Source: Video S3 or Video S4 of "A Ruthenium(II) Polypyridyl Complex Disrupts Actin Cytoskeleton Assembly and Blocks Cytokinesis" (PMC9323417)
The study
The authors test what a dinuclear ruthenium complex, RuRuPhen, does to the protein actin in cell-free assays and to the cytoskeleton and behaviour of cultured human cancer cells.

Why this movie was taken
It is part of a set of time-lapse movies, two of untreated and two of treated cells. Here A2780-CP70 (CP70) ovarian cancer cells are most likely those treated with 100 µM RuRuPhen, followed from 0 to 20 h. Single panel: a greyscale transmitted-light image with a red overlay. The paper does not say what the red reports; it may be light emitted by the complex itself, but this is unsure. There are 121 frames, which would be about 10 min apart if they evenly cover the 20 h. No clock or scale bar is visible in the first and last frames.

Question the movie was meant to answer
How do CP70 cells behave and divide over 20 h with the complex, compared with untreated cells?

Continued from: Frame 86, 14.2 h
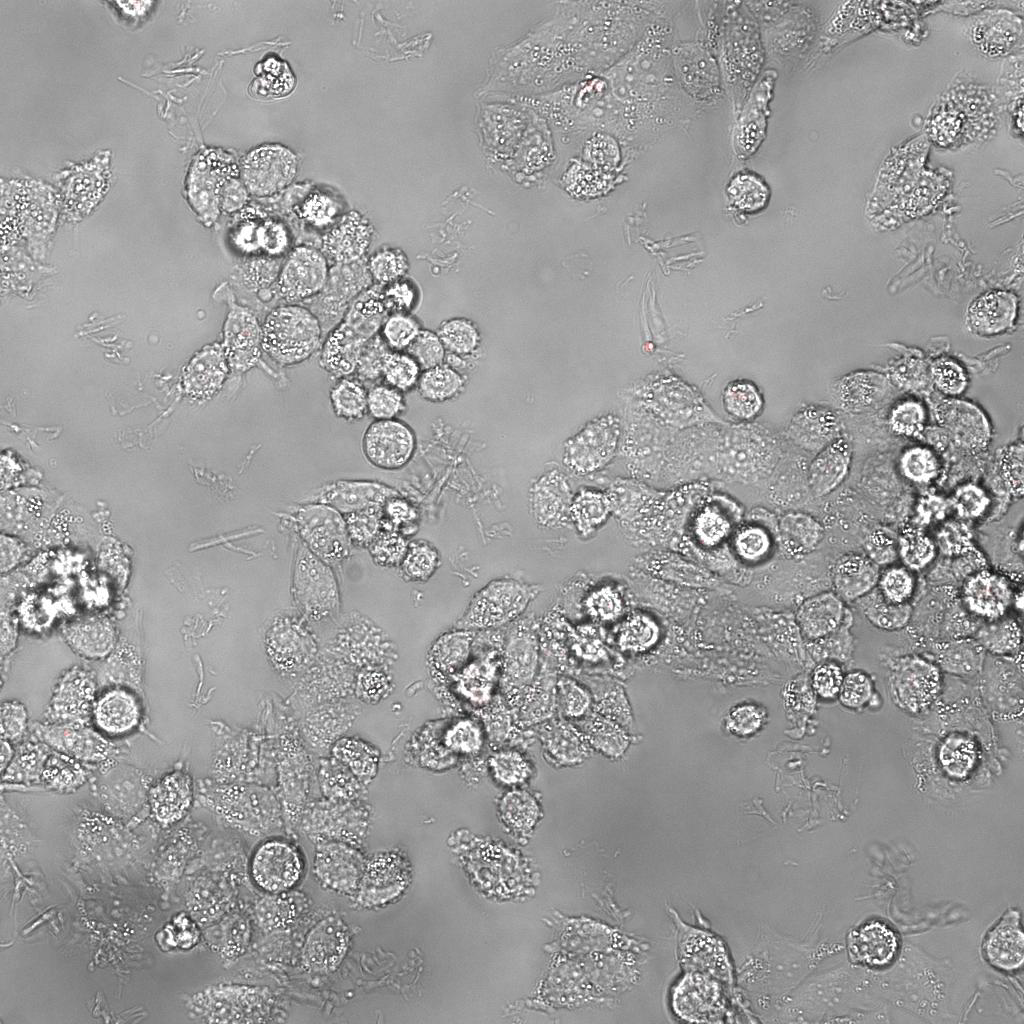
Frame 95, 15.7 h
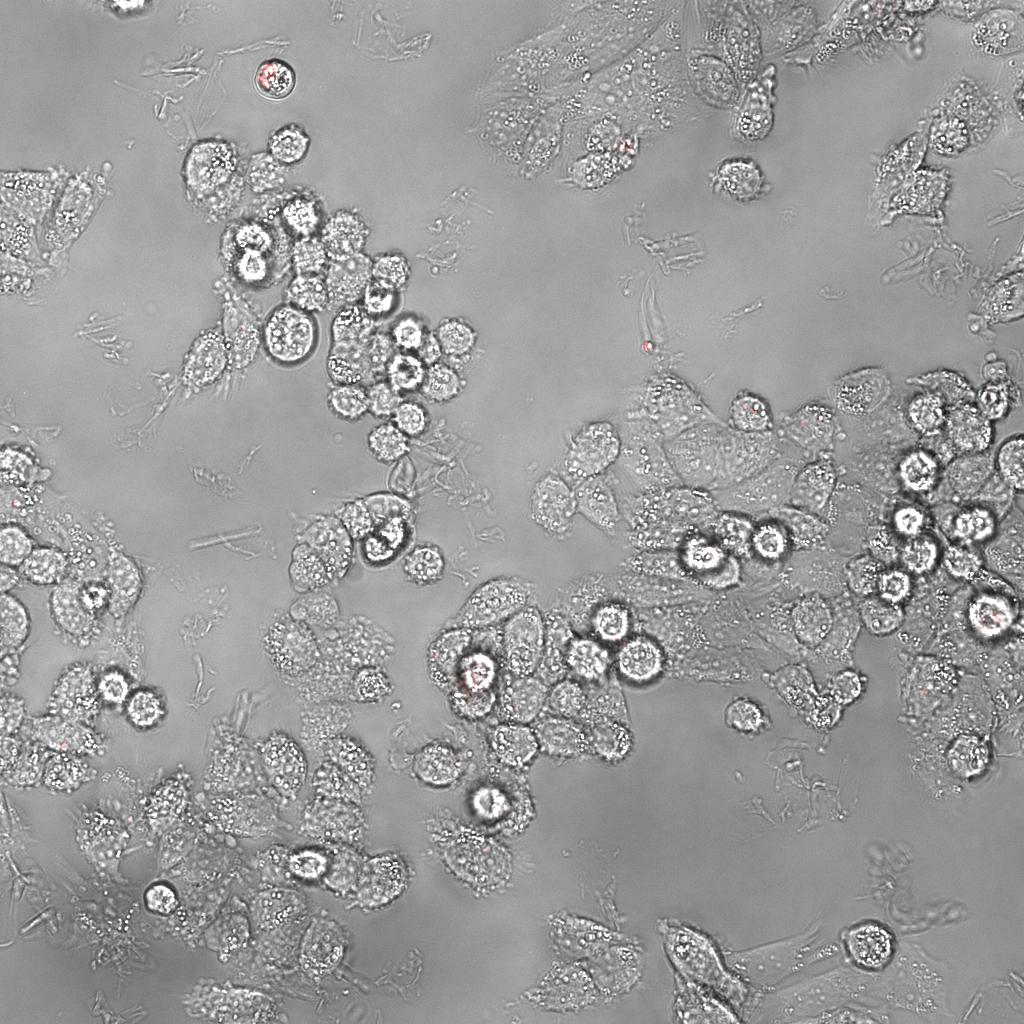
CP70 cells keep cleaving 15 h into the presumed treatment, and most spheres pending at 14.2 h resolve. A lower-left sphere has become one flatter and one perched cell by about 14.3–14.5 h, and the one at the lower tip of the upper-left cluster has split by 14.5–14.7 h. The bipolar cell left of the central cluster rounds up and is two cells by 15.2 h. Two large round neighbours in the upper-left cluster both divide by 15.3 h, another loosely synchronous pair. A third there stays a large undivided sphere from 14.3 h, so it is slow in mitosis or not mitotic. Spreading also works: a rounded cell at the lower edge flattens into an elongated one.

The isolated lobed cell collapses into a smooth sphere and gains a localised overlay signal at about 14.8–15.0 h, more than 3 h after it first lobed, and the signal persists. If the overlay reports the complex, its failing membrane is probably now letting the complex in, though adhering debris is possible. A round, perched cell at the left edge of the central cluster also carries weak signal without having lobed, so labelling need not follow visible fragmentation. Attached neighbours stay nearly dark. A bright, loosely attached clump drifts off the left-edge cells by 15.0 h, leaving flat cells beneath.

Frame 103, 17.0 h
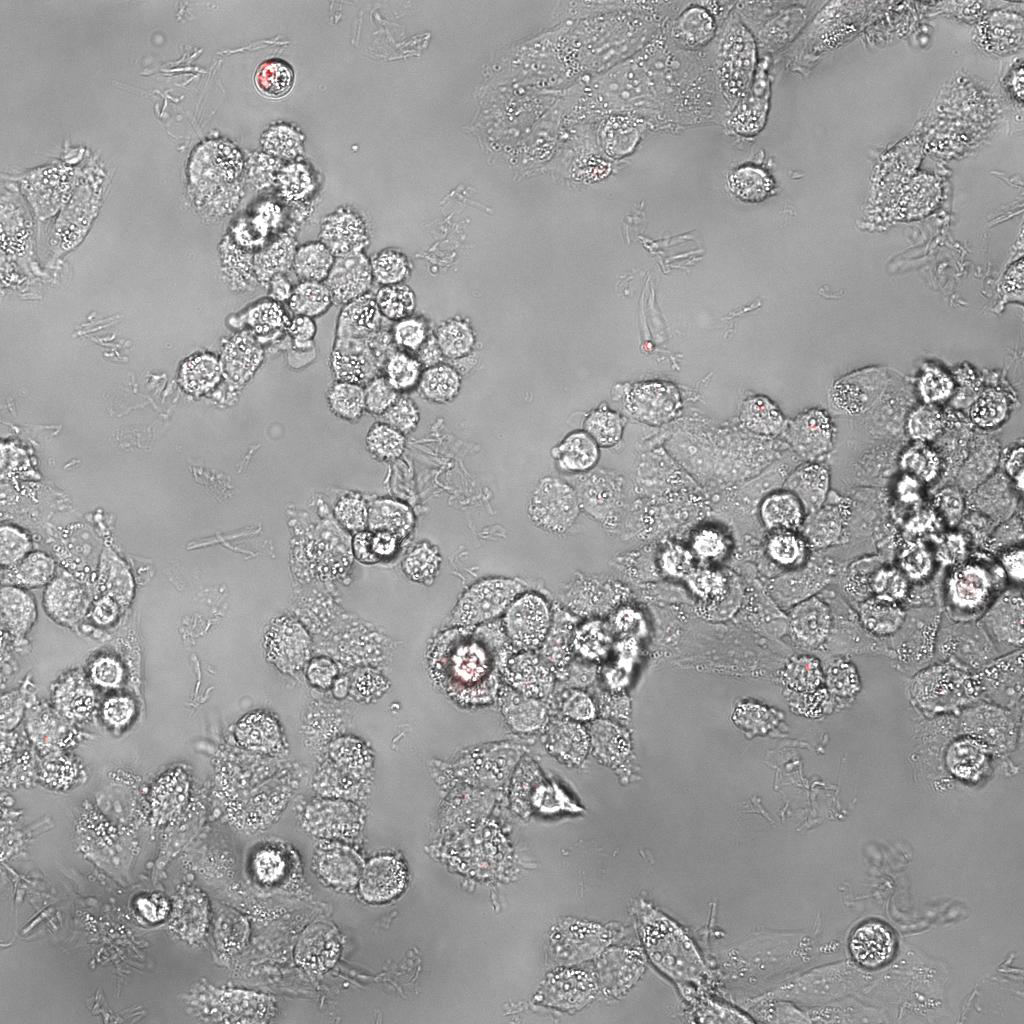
CP70 cells still round up and cleave 17 h into the presumed treatment. At the left edge of the right-hand sheet, an attached oval cell is a tense sphere at 16.8 h and two daughters by 17.0 h. One of two spheres perched on that sheet has also split by then, while a granular cell nearby has tightened into a smooth sphere, probably entering mitosis.

The slow sphere in the upper-left cluster persists until 16.5 h, then gives way to unequal, bulging bodies. After more than 2 h round, this may be a delayed, possibly multipolar division, but blebbing would look similar.

Actin-driven spreading also continues: a perched cell at lower centre slides off its neighbour and by 17.0 h extends a pointed protrusion, while upper-right cells flatten.

The overlay signal deepens in the collapsed isolated cell, and roughly triples in the perched cell at the left edge of the central cluster, which remains round and refractile without lobes. If the signal is the complex, that cell is probably taking it up while its outline is still whole, or losing its barrier without fragmenting. Small specks on some attached cells could be vesicles or surface debris, so general uptake remains unsupported.

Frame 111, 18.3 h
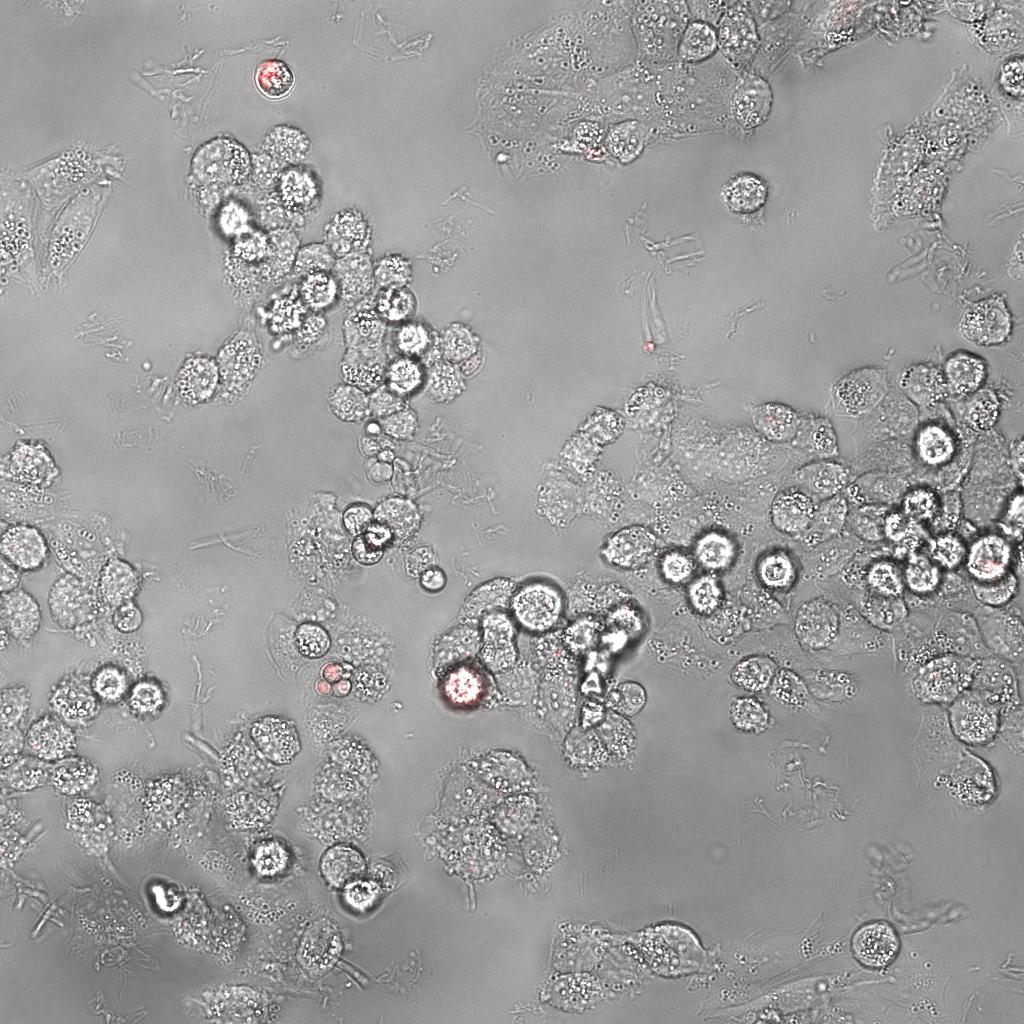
Death is becoming easier to see among the CP70 cells late in the presumed treatment, while division and spreading continue. Left of the central cluster, one small rounded cell breaks into several smooth, unequal lobes by 17.2–17.3 h and gains overlay signal only at about 17.8 h. A knobbly daughter just above it bursts into lobes by 17.5 h, and a cell at the tail of the upper-left cluster by 17.8 h, both without clear signal. Apoptotic fragmentation is likely, but its cause cannot be assigned without controls. Lobes before label suggests that the membrane fails after fragmentation starts, if the overlay reports the complex. Yet the perched, unlobed cell at the left edge of the central cluster roughly doubles its signal over this interval, so lobing is not required. Attached cells still show only specks.

A smooth sphere in the lower-left group has probably divided by 18.3 h. In the central cluster, one cell enlarges into a tense sphere and its neighbour looks dumbbell-shaped, perhaps in cleavage. The spindle-shaped cell at the lower edge draws in its processes by 17.8 h, possibly for mitosis.

The pointed perched cell rounds up by 17.2 h, then flattens into the patch below by 18.2 h, so its first protrusion failed but later spreading succeeded.

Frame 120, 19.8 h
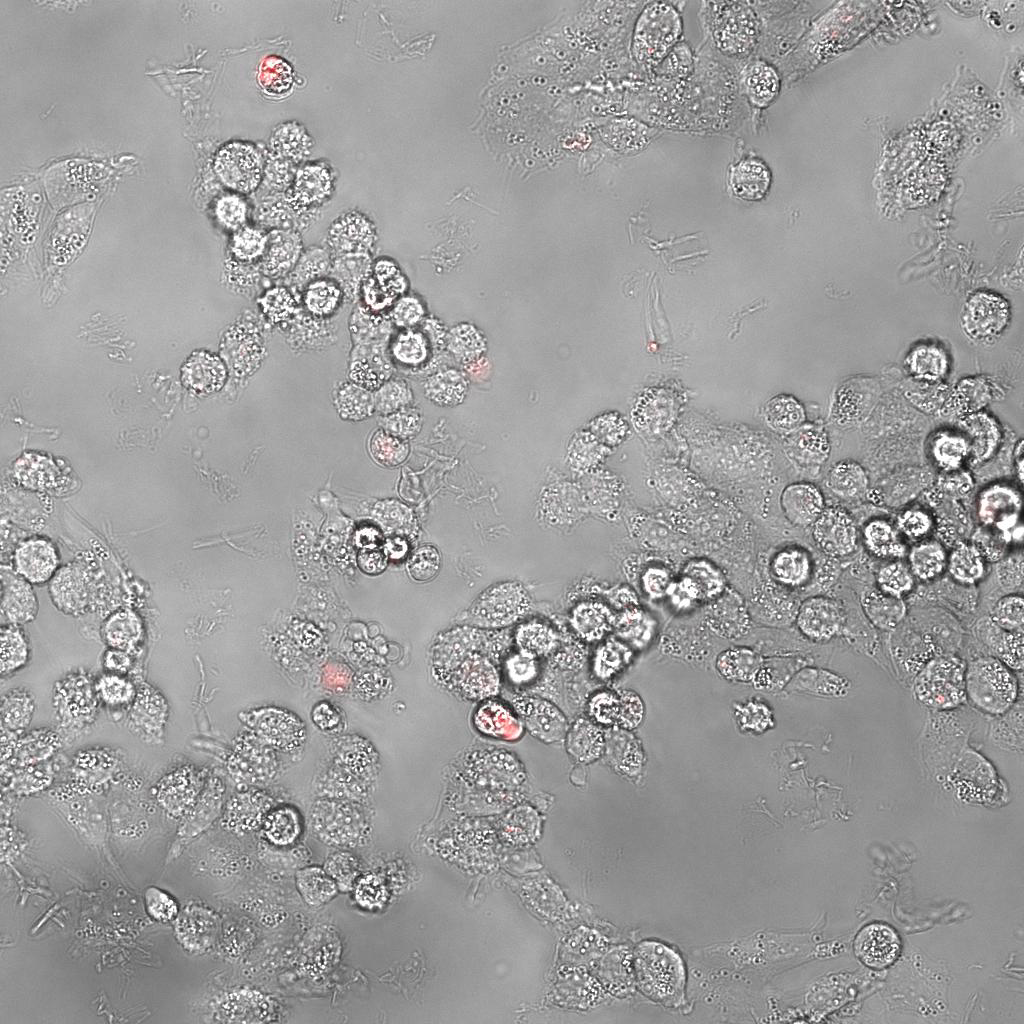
The CP70 population ends the interval still dividing and spreading, while a minority of dying cells loses membrane integrity. At the tail of the upper-left cluster, the lobed cell that lacked clear signal becomes a swollen, thin-edged body and labels from about 19.5 h, roughly 1.7 h after lobing. This supports signal following membrane failure, as in secondary necrosis. The labelled fragments left of the central cluster have merged into one diffuse body by 18.8 h, and beside them a neighbour shows smooth, vesicle-like blebs by 19.5 h. On the right side of the upper-left cluster, one of the small rounded cells, probably a daughter that never respread, takes up a diffuse signal from about 18.5 h without obvious lobes. It may be dying more quietly.

Mitosis is harder to follow now. A lower-left sphere has probably divided by about 19.3 h. The central cluster's tense sphere has given way to smaller cells, but shuffling neighbours hide the cleavage. Two other cells, at the right edge and the lower edge, have rounded by 18.7 h without visibly dividing, so rounding alone is not proof of mitosis.

Spreading still works: cells from the lower-centre patch extend across open substrate and join the group below. Attached cells show only specks of signal, and attributing deaths to the complex needs controls.

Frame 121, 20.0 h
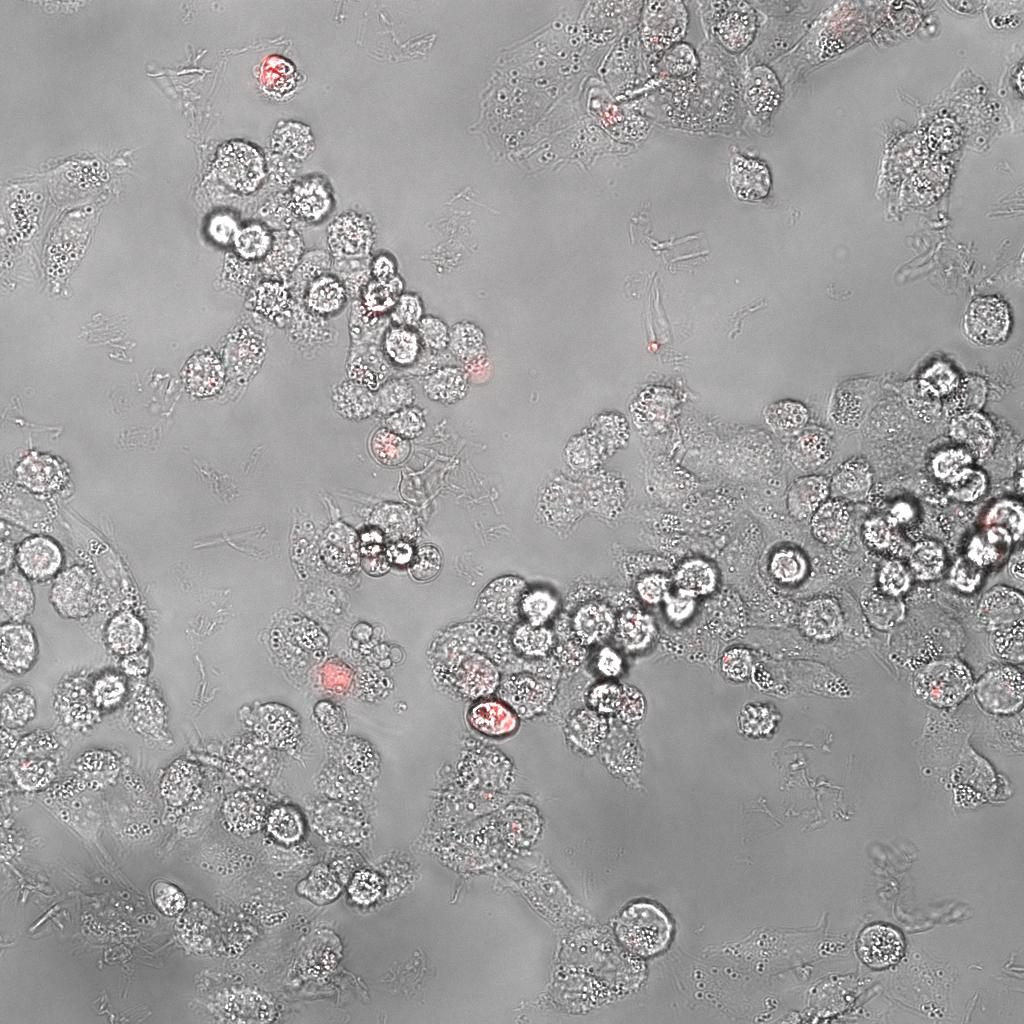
The CP70 population ends the movie still remodelling adhesion, with death confined to a visible minority. In the group at the lower edge, a large oval cell draws up into a tense sphere within about 10 min, probably entering mitosis. The round cell below the upper island turns angular, perhaps starting to spread. The two cells rounded since 18.7 h stay undivided. On the right-hand sheet, two touching bodies replace one bright sphere, but moving neighbours leave division unproven.

The overlay brightens by about two-thirds in this single step, in nearly every labelled cell and in faint specks alike, so this is probably a change of display scaling rather than sudden uptake. The more even look of the labelled oval cell at the left edge of the central cluster, and the extra specks on attached cells, therefore cannot be read as a leak spreading through them. The same few bodies stay the brightest: the isolated cell, this oval cell, the diffuse remnant left of the central cluster and two bodies in the upper-left cluster.

Over 20 h, spindle function, furrowing and spreading therefore persist in many cells. Final abscission, subtler actin effects, slower reattachment and drug-caused death can be judged only against controls.

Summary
CP70 cells balance adhesion against division. Actin-driven protrusion keeps them spread; cortical actomyosin then rounds them, and a contractile ring cleaves them. In the presumed complex this cycle runs from the first complete early view (0.3 h) to the end. Divisions cluster at 0.5–0.8 h and in the upper island at 5.5–6.0 h, and recur at 8.3, 11.5, 15.2 and 17.0 h, often within about 40 min of rounding. Daughters bleb, then some flatten within an hour, while others, even in the same island, stay compact for hours. Death appears later: an isolated cell lobes at 11.5 h and gains overlay signal at about 15.0 h; another cell lobes at 13.8–14.0 h and at least three more at 17.2–17.8 h, yet spreading and rounding continue at 20.0 h.

The 0.0 h frame repeats 7.7 h and most of the 0.2 h frame repeats 8.2 h; only their upper strips belong to the start. The last frame shows the overlay brighter throughout, probably by display scaling.

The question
The movie answers this partly. CP70 cells keep rounding, furrowing and respreading for most of 20 h, so neither mitotic entry nor cleavage is blocked across the population. The clearest frames are 4.0–4.5 h, 5.0–6.0 h (upper island), 11.2–11.5 h (probable metaphase plate, then cleavage) and 16.8–17.0 h. Some cells differ: one sphere seems to stay round from 3.2 h to about 6.3 h before dividing, another from 14.3 to 16.5 h before becoming unequal bodies. Related work reports that this complex hinders actin assembly and blocks late cytokinesis in CP70 cells [PMC9890726]; abscission is not resolved here, so furrowing does not contradict it.

Comparison movies suggest a difference in expansion. Here cells cover about 60% of the field at both 5 h and 19.7 h, and in one companion movie, with similar substrate strands and stronger overlay, about 55%. In two movies with little or no overlay, cover rises from about 55% to 95% and from 80% to 98%. So divisions here add little spread area, as expected if spreading, growth or survival is reduced. One near-dark movie also builds up large clumps of rounded cells, so rounding alone is not a drug signature. Which movies are untreated is not labelled: appearance pairs this one with the strand-bearing movie, file order with another, so the contrast is suggestive only.

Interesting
1. Overlay signal usually follows probable death: about 3.4 h after lobing in the isolated cell, 0.5 h left of the central cluster and 1.7 h at the upper-left tail. But a perched cell at the central cluster's left edge labels strongly from 16–17.5 h without lobing first. Related dinuclear complexes hardly emit in water and light up on DNA [PMC4298790], so labelling may mark entry and binding. I am fairly sure of the order, less of the cause. Test with a membrane-impermeant dye, annexin V and measurements of cellular ruthenium.

2. Neighbouring cells divide close together (upper island, 5.5–6.0 and 9.0–9.3 h; one pair, 7.7–8.3 h). Sisters may inherit similar cycle timing, although shared surroundings could contribute. I am fairly sure of the timing, unsure of kinship. Track lineages with a nuclear label and FUCCI, comparing sisters with unrelated neighbours.

3. Many daughters stay knobbly, rounded and in contact for hours while others flatten within about an hour. Crowding, weak adhesion, altered actin or failed abscission could explain this. The unevenness is clear; its cause is not. Measure respreading and abscission times in treated and control cells, on bare and fibronectin-coated substrate, with live actin, adhesion and midbody markers.

